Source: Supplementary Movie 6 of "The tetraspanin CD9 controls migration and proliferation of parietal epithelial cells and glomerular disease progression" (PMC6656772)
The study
The authors ask what the membrane protein CD9, a tetraspanin, does in parietal epithelial cells (PECs), which line the capsule around the kidney glomerulus, and in glomerular disease. They use mouse models, human biopsies and a cultured PEC line.

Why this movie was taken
It is one of six films of a gap assay comparing PECs carrying a Cd9 shRNA or a control scramble shRNA, each unstimulated, with HB-EGF or with PDGF-BB. This one shows scramble shRNA (control) PECs with PDGF-BB (10 ng/mL in the methods). Cells were grown to confluence in a two-well ibidi insert and kept overnight in 1% serum; removing the insert left a cell-free gap of about 500 µm. Single panel, greyscale transmitted-light view; no fluorescent marker is described. Pictures were taken every 30 min; the movie legend gives 24 h in total (the methods say 12 h, but 49 frames fit 24 h). No printed clock or scale bar.

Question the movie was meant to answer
How do control PECs at the two edges behave, and does the gap change, over time in the presence of PDGF-BB?

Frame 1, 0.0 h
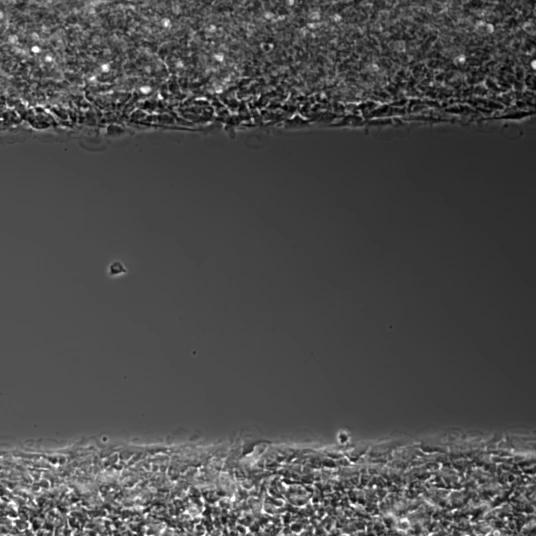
Two confluent sheets of parietal epithelial cells (PECs) face each other across bare substrate, newly freed from the insert wall that held their edges. In the healthy kidney, PECs form a quiet, flat lining on Bowman's capsule; in crescentic disease and focal segmental glomerulosclerosis they become activated, proliferate and migrate toward the glomerular tuft. The assay models that switch by giving the cells free space plus PDGF-BB, whose receptors, PDGFRβ especially, are known in other cells to drive PI3K and Rac signalling, actin protrusion and migration. The ligand was presumably added evenly to the medium, so any inward direction should come mainly from the free edge rather than a gradient. These scramble-shRNA cells should keep CD9, a tetraspanin that organises integrins and receptors in the membrane, making them the reference for the knockdown.

At this moment the cells show no clear invasion: both fronts are nearly straight, and the marginal cells of one sheet lie stretched along the edge, as the insert wall probably moulded them. Faint, thin outlines just ahead of both fronts may be first lamellipodia or residue left by the insert. Bright round bodies on that same sheet are probably loosely attached, dying or dividing cells, and the lone body in the gap may be a stray cell or debris.

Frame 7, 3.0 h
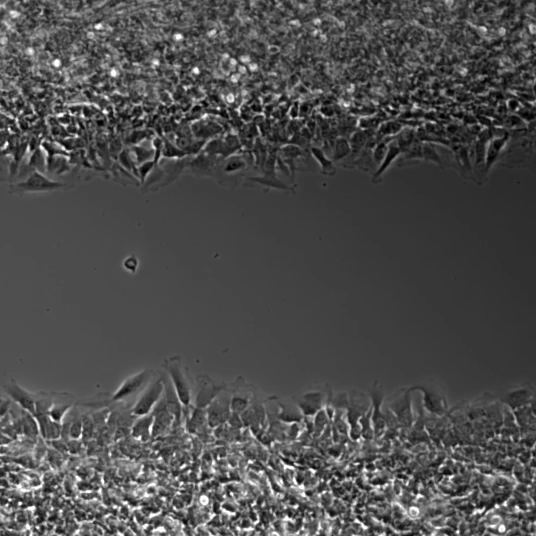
The control PECs have switched from a static border to active migration, and both sheets are invading the gap. Flat lamellae appear along the edges within the first half hour, before most cell bodies move out, which favours reading the faint outlines at the start as early lamellipodia. By 3 h the gap has narrowed by about 30%, so each front has moved at roughly 25 µm/h if the gap began at 500 µm. That is too soon for proliferation to be the main cause; spreading and crawling of existing cells explain it better.

Many marginal cells have turned from lying along the edge to pointing into the gap, with broad leading lamellae, probably built by Rac-driven actin assembly and new integrin adhesions. Most stay in contact with followers, but rows behind the front are loosening and some cells lead as spindles, so the fronts become ragged. The free edge is enough to start this: unstimulated cells of the same line, in the companion film, close about a quarter of their gap in the same time, and free space alone triggers edge migration in other epithelia (PMC3167843). The lone body in the gap has neither spread nor crawled, so it is probably debris or a dead cell.

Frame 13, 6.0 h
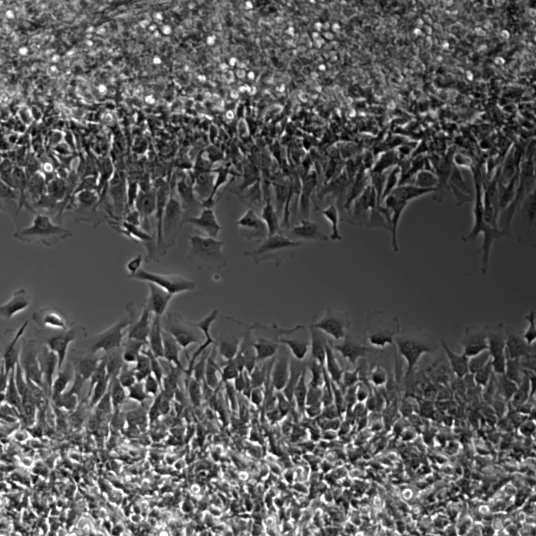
The PECs are shifting from a spreading edge to loosely coordinated streaming, and they speed up. Each front moves at about 35 µm/h over these three hours, against about 25 µm/h before, leaving a little over a quarter of the starting gap. Rows behind both edges have loosened and elongated toward the gap. The dense sheets behind are not passive: they creep inward too, at about 10 µm/h or more near the loosened rows and only 2–7 µm/h deepest in the field. This graded flow suggests that pull through remaining contacts and newly released space reach many cell rows back, although active crawling of the followers would look similar. No clear burst of division explains the advance.

Leader cells are now less tightly held. A small group on one front extends as a finger, its lead cell tethered to followers until it nears the opposite front, while other cells draw out thin tails and a few separate completely. This suggests that traction at the front now outpaces cell–cell adhesion and rear release, a partly mesenchymal style that PDGF-BB could favour. It does not require the ligand, since single cells also leave the fronts in the unstimulated companion film. The lone body stayed inert until the finger's tip touched it at 6 h, consistent with debris or a dead cell.

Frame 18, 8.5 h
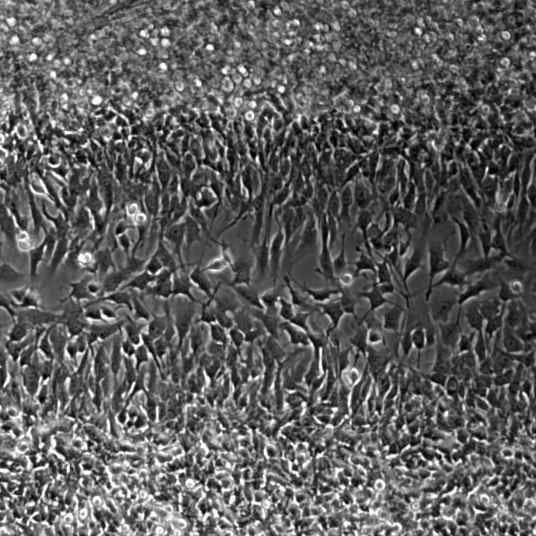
The two PEC sheets have met, and the gap now closes by bridging rather than by two fronts advancing. The finger's leading cells contact cells from the opposite side by about 6.5 h. More bridges follow, splitting the gap into bays by 7.5 h, and by 8.5 h only small bare pockets remain. Front speed no longer describes closure well.

Along the seam, many cells are star-shaped or lie across the direction of travel, while followers still point inward. Repeated collisions probably make cells retract and repolarise (contact inhibition of locomotion), although crowding could also turn them. The seam is a loose meshwork with long processes, so meeting has not yet rebuilt a compact epithelium.

Division now probably contributes: a rounded cell near the seam at 8 h is replaced by a bright pair in nearly the same place at 8.5 h, and similar pairs lie nearby. PDGF-BB is a known mitogen in other cells, but migration still accounts for most of the closure.

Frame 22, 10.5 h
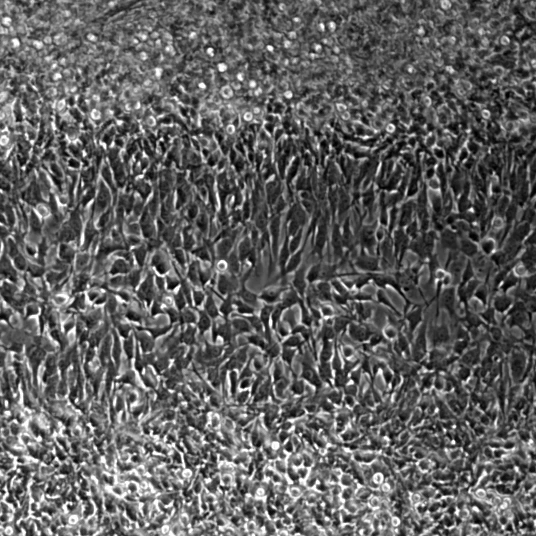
The PECs have covered essentially all the bare substrate and now fill in thinly covered places behind the first bridges. The bays shrink to nothing recognisable as bare floor by about 9–9.5 h. Midway along the seam a pocket persists, but by 10–10.5 h a broad, fan-like lamella spreads across it, so it lacks cell bodies rather than cell cover. Followers still point inward and the dense sheets have slowed to a few µm/h, so the seam probably fills mainly by continued inflow and spreading of nearby cells.

Along the seam, the star-shaped meshwork becomes more crowded, with shorter, variously oriented cells. Lost free space and repeated contacts probably limit protrusion, although a few cells still stretch long processes along the seam. Contact is therefore nearly continuous, but an ordered epithelium has not returned.

Two of the three conspicuous bright pairs disappear by 9 h, as expected if daughters reattach and flatten, which supports some division. The third leaves a small bright body that is still there at 9.5 h, which fits a detached or dying cell as well as a slow daughter. Another cell near the central pocket rounds up by 9 h and remains round at 10.5 h, suggesting delayed mitosis, detachment or death.

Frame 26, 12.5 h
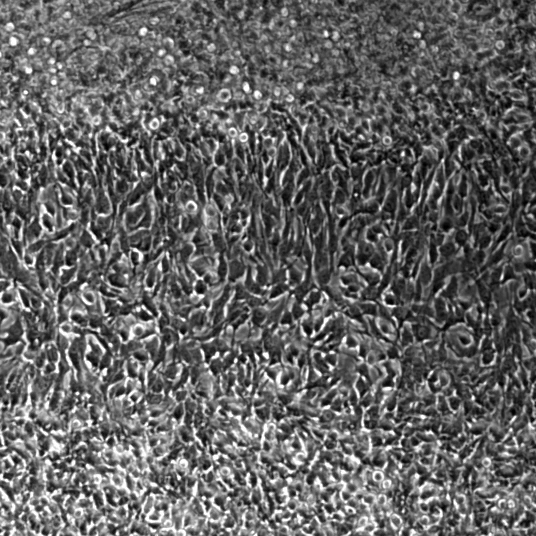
The control PECs complete closure in this interval, and the tissue passes from invading space to rearranging within a continuous layer. The fan-like lamella that covers the last central pocket is broad and streaked at 11 h, shrinks by 11.5 h and is no longer distinguishable by 12 h as cell bodies crowd in. The long processes lying along the seam also disappear by about 12 h, probably retracted or hidden between neighbours.

Closure has not stopped movement: cells around the seam change shape and neighbours between frames, so the layer is not yet jammed. Many followers on one side still point inward, while alignment on the other side has already weakened and seam cells are shorter and randomly oriented. Residual polarity and continued slow inflow from the denser sheets could sustain this motility. PDGF-BB is not needed for it, since the seam of the unstimulated companion film changes about as completely from frame to frame.

The round cell beside the pocket is gone by 11 h without a clear daughter pair, so division, respreading and detachment all remain possible.

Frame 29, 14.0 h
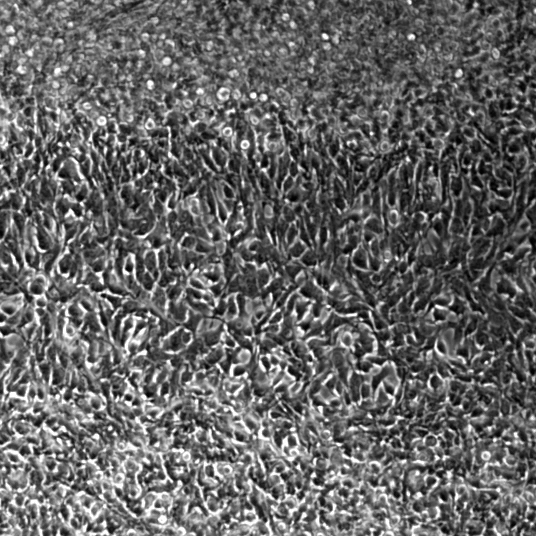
The control PECs keep the gap closed and are now remodelling the joined layer instead of advancing. No bare space reopens, but cells around the former seam still change shape and neighbours so much within 30 min that few can be followed, so contact has not yet arrested them.

Inward polarity is fading unevenly. On the side where long followers pointed toward the seam, alignment weakens a little and some stretches stay aligned; on the other side it falls to about half. With no free edge to steer them, cells probably repolarise locally through repeated collisions. Small clusters of compact, polygonal cells appear near the seam beside broad, smooth patches, probably flattened cells or lamellae. Most patches shift or vanish between frames, but one site beside the seam keeps curved cells wrapped round a smooth or rounded centre from 12.5 h to 14 h. It may be a local whorl or neighbours enclosing a well-spread cell.

The original sheets remain denser and creep inward only slowly, so density has not evened out. I see no clear division here. Lower density at the seam could help sustain motility.

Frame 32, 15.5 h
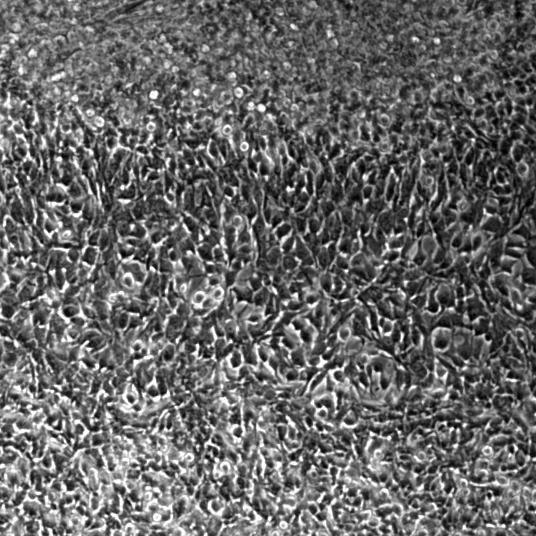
The control PECs continue to rearrange within a closed layer, and their memory of the gap keeps fading. On the side that kept long, inward-pointing followers, many cells are now shorter and plumper, though some rows remain aligned. On the other side hardly any shared direction is left. Cells around the former seam still exchange neighbours too fast to follow singly, so the layer is losing direction before it loses motility.

Beside the seam, the smooth area with curved cells around it stays in the same place through the interval, and a second such area lies nearby. These may be well-spread cells that neighbours wrap around, or small local whorls that outlast the cells passing through them.

Division probably continues at a low level: a bright pair appears near the seam at 14.5 h and is gone by 15 h, as reattaching daughters would be. Another pair, in the dense sheet, stays bright throughout, which fits loosely attached or dying cells better. Nearer mid-seam, cells enclosed in a ring at 14.5 and 15 h are replaced by a cluster with two bright round cells at 15.5 h, whose fate is open.

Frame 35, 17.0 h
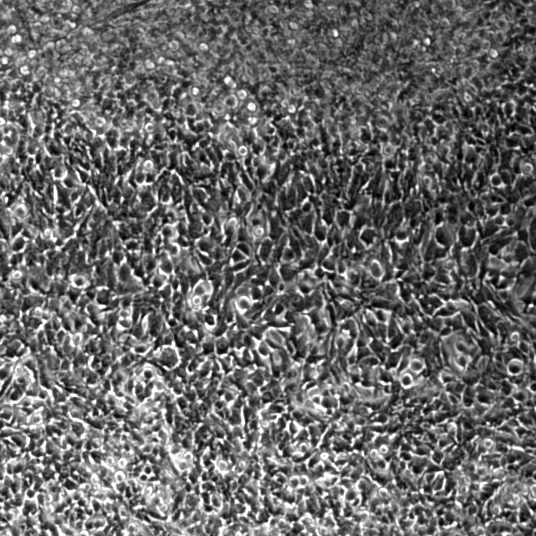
The control PECs are still rearranging without any gap reopening, and their shared direction continues to fade gradually. On the follower side, the excess of cell edges pointing at the former seam weakens only slightly over the interval; cells look shorter in places at 17 h, but there is no sudden loss between 16.5 and 17 h. With contacts on all sides, protrusions probably compete rather than favour one direction. Crowding could also shorten the cells.

Packing remains patchy. Of the two smooth areas beside the seam, one is still recognisable at its old site, while the other is no longer distinct, so these patches last for hours but not indefinitely. Elsewhere near the seam, neighbours curve around small groups of cells, perhaps local swirls.

A rounded pair near the lasting patch at 17 h may be recent daughters, but I cannot trace its parent. A rounded cluster nearer the middle of the seam persists in changing form throughout, which fits poorly attached cells better than one quick division.

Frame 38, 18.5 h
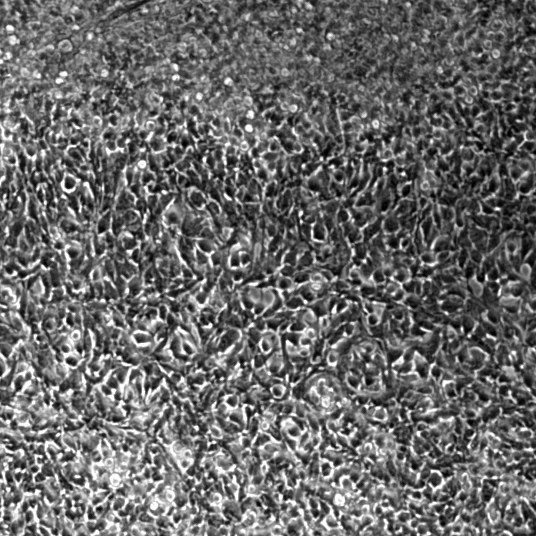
The control PECs keep the layer closed but still do not settle, and their shared direction goes on weakening slowly. Some long cells on the follower side still point at the former seam at 17.5 and 18 h, and fewer seem to by 18.5 h, but the overall excess of inward-pointing edges neither recovers nor collapses. Individual cells probably extend and retract among moving neighbours while the population loses its common axis.

Some thin cells now lie along the seam itself, perhaps marking where opposing sheets press together. Nearby, curved cells enclose compact groups that look like small whorls, while the older smooth patch becomes less distinct. On the follower side, a broad, smooth cell appears by 18 h and remains at 18.5 h; it may be spreading among its neighbours or changing height.

The rounded pair from 17 h is no longer distinct by 17.5 h, compatible with daughters flattening. The mid-seam cluster shrinks and is lost by 18 h, through respreading or detachment. Neither shows that proliferation drives the rearrangement.

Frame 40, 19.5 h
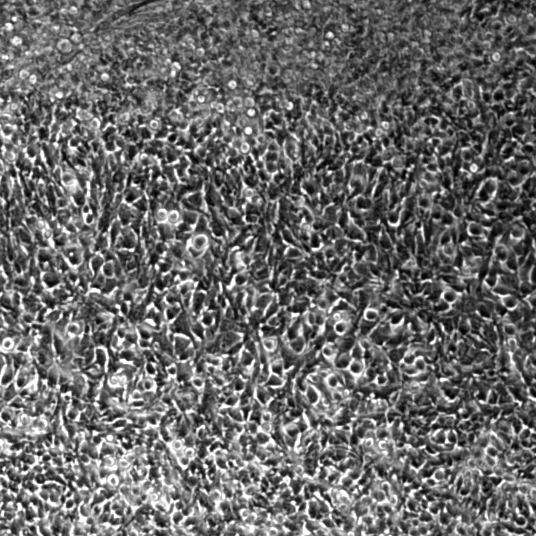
The control PECs keep rearranging in the closed layer, and this interval gives the clearest evidence so far that some divide there. On the follower side, the broad, smooth cell at 18.5 h gives way to a rounded, bright cell at 19 h, then to two equal round cells touching at the same spot at 19.5 h. That is the order expected of mitotic rounding and cytokinesis, so the broad cell was probably the parent. A neighbouring cell has also rounded by 19.5 h, but its fate is open. Nearer the seam, another round cell is followed by a less certain pair.

Crowding has therefore not fully blocked the cell cycle. PDGF-BB could support this, but so few divisions cannot account for the general rearrangement.

Long followers still point inward in places. The cells lying along the seam become less distinct and others now cross it, while one whorl-like group beside it persists, so local order remains uneven.

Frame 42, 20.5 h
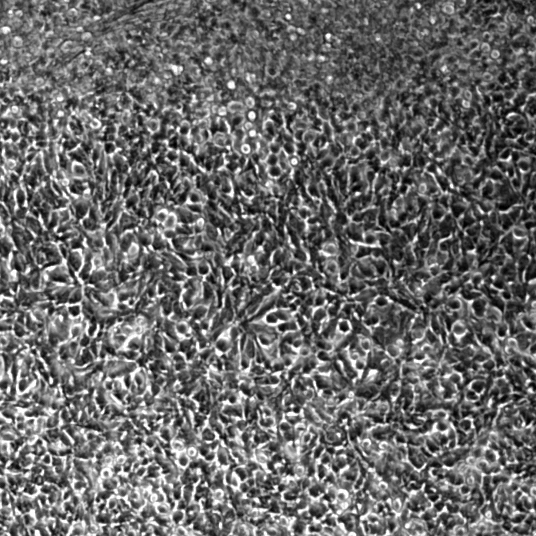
The control PECs keep the layer closed and begin to organise around local centres instead of the old gap axis. Near the former seam, long cells converge on a shared point like petals. The clearest of these rosettes sits mid-seam, where a looser convergence is already recognisable at 19.5 h, and a second one nearby becomes distinct only by 20.5 h. A less complete fan lies further along. Cells may be pulling on a common contractile or adhesive focus, or elongated neighbours meeting from several directions may simply pack this way. Without an actin or myosin marker I cannot choose, and the newer rosette rests on one frame.

The two daughters from 19.5 h lose their round, bright outlines by 20 h, as expected if they reattach. A less regular bright pair occupies nearly the same place at 20.5 h, so respreading may be incomplete, or these may be other cells. Their rounded neighbour is gone by 20 h without a clear pair, so its division remains unproven.

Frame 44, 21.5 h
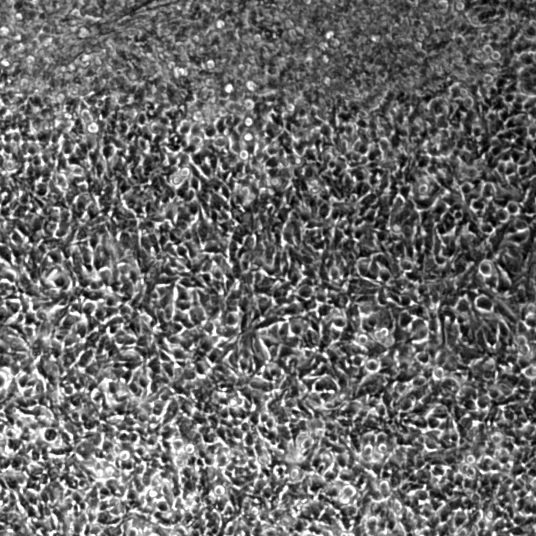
The control PECs keep the layer closed, and most of their local patterns prove short-lived while one persists. The mid-seam rosette still has long cells converging on nearly the same point at 21 and 21.5 h, though its surrounding cells change, so it is more than a chance alignment in one frame. The second, seen only at 20.5 h, is gone by 21 h, and so was probably a brief crossing of elongated cells. Close to that site, a smooth, bright patch at 21 h becomes a ring of curved edges around a compact centre at 21.5 h, perhaps a small whorl or one cell starting to round up.

Followers that pointed inward look shorter and more mixed by 21.5 h, although the overall alignment, already weak, hardly changes in this hour. Neighbours still change too quickly to follow, so the cells lose their common direction without becoming still.

The bright pair from 20.5 h disappears by 21 h, compatible with respreading or detachment. New rounded cells near the seam at 21.5 h have no traceable outcome yet.

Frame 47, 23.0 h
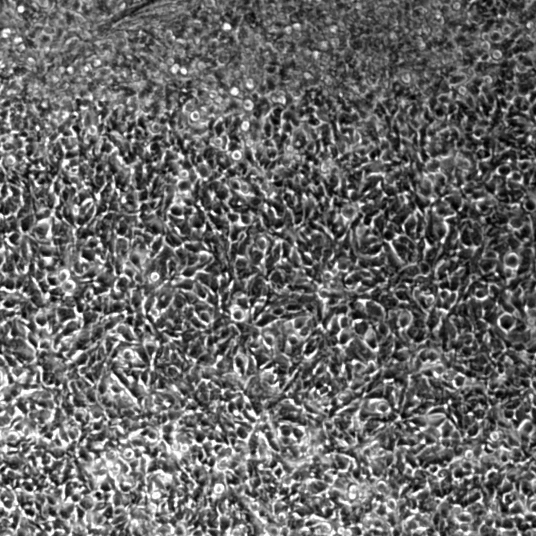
The control PECs keep the layer closed and mobile while local centres weaken and re-form within it. At the mid-seam rosette, long cells still fan toward a shared point at 22 h. The pattern is weakest at 22.5 h, and by 23 h a partial convergence is present close to the same point, beside a newly rounded cell. Another convergence further along the seam is recognisable at 22.5 and 23 h. Shared traction, local adhesion or simple packing could produce both.

The followers' inward alignment is now faint: it drops again between 21.5 and 22 h and stays low to 23 h, while oblique streams appear near the seam. The gap axis is therefore almost forgotten, replaced by local order rather than by a settled sheet.

Division probably continues. Near the seam, the curved patch at 21.5 h gives way to a rounded form at 22 h, then to a poorly resolved pair at 22.5 h and two touching round cells at 23 h. Some apparent small whorls may therefore be cells entering mitosis.

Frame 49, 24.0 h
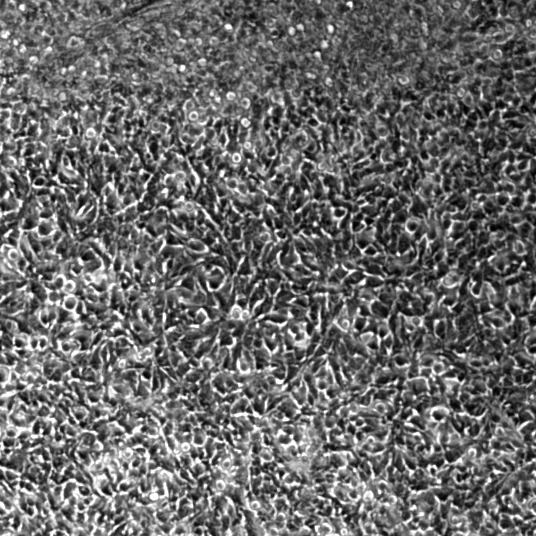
The control PECs end the film with the gap closed but the layer still mobile. The mid-seam rosette, which had weakened, is prominent again by 23.5 h and stays so at 24 h, with long cells radiating from nearly the same site. Local adhesion or traction may persist there while its participants change, although repeated packing around rounded cells remains possible. The layer seems to change less in this last step, but the same is true in all the companion films examined, so the final interval was probably shorter rather than the cells calmer.

At that centre, the rounded cell from 23 h is replaced by two touching, somewhat unequal round bodies by 23.5 h, still there at 24 h, probably a division. The earlier pair near the seam stays rounded, joined by another round cell, so its respreading is slow or its identity as daughters uncertain. An isolated bright cell nearby is lost by 24 h, through detachment, death or respreading.

Overall, migration covered the bare substrate by about 9 h and cell bodies filled the last thin pocket by 12 h. Neither contact nor crowding then stopped movement or apparent division, while the shared inward direction faded almost completely.

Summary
PECs confined at two edges turned open space into directed movement. Lamellae appeared within the first half hour. By 3 h many marginal cells pointed into the gap. The fronts moved at about 25 µm/h at first and about 35 µm/h from 3 to 6 h, probably by actin-driven protrusion and adhesion to the substrate. Rows behind loosened and followed, and the dense sheets crept inward too, more slowly with depth. By 6 h leaders formed a finger and some cells separated. Opposing cells touched by about 6.5 h, bridges split the gap into bays, bare substrate was gone by about 9 h, and cell bodies filled the last lamella-covered pocket by 12 h.

The joined layer then kept moving until 24 h. Cells changed shape and neighbours, while inward alignment faded gradually, earlier on one side than the other. Whorls and rosettes formed near the former seam, some holding one site for hours. Rounding followed by paired cells, most clearly at 18.5–19.5 h, indicates some division, but early closure was too fast for proliferation to be its main cause. Contact thus ended invasion without stopping motility, and no compact, ordered epithelium returned.

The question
With PDGF-BB present, control PECs at both edges polarise into the gap, migrate as loosely connected streams with some separating leaders, and close it completely. The gap narrows by about 30% by 3 h, to a little over a quarter of its starting width by 6 h, is bridged at 6.5–8.5 h and has no bare floor by about 9 h. It stays shut to 24 h. In the frames above, compare 0, 6, 8.5 and 12 h.

The companion films put this in context, one film per condition. Unstimulated control cells also close, about 1–1.5 h later, although their starting gap was slightly narrower, and HB-EGF-treated controls close about as fast as these. So PDGF-BB at most speeds closure modestly here. Movement after closure does not need it, since the unstimulated seam keeps changing as much. Cd9-shRNA cells are much slower: with PDGF-BB they close at about 13–15 h, and unstimulated they still have a small gap at 24 h. CD9 therefore appears to matter more than the ligand, but replicates are needed, and knockdown effects other than on migration are not excluded.

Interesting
First, long cells repeatedly converge near one mid-seam site (20.5–22 h and 23.5–24 h), weakest at 22.5 h. This could mark a traction or adhesion focus, or packing around rounded cells. I am fairly sure of the pattern, unsure of its cause. Live actin and myosin reporters, traction microscopy and local laser ablation could separate these.

Second, direction is lost long before motility. On one side the excess of inward-pointing cell edges (0 for none, 1 for complete) falls steadily from about 0.4 at 12 h to 0.1 at 24 h, while cells still exchange neighbours. The unstimulated control film shows a similar decay, whereas Cd9-shRNA cells with PDGF-BB stay aligned on one side to 24 h, perhaps only because they closed later. I am confident of the decay, not its cause. Nuclear tracking at shorter intervals, with density and time since closure matched, would test this.

Third, an oblique streak in one dense sheet, not evident at 0 h, is present by 4 h and remains at 24 h. It might be a fold, a tension line or multilayering. I am moderately sure it is cellular. Confocal stacks with actin and matrix staining would show which.

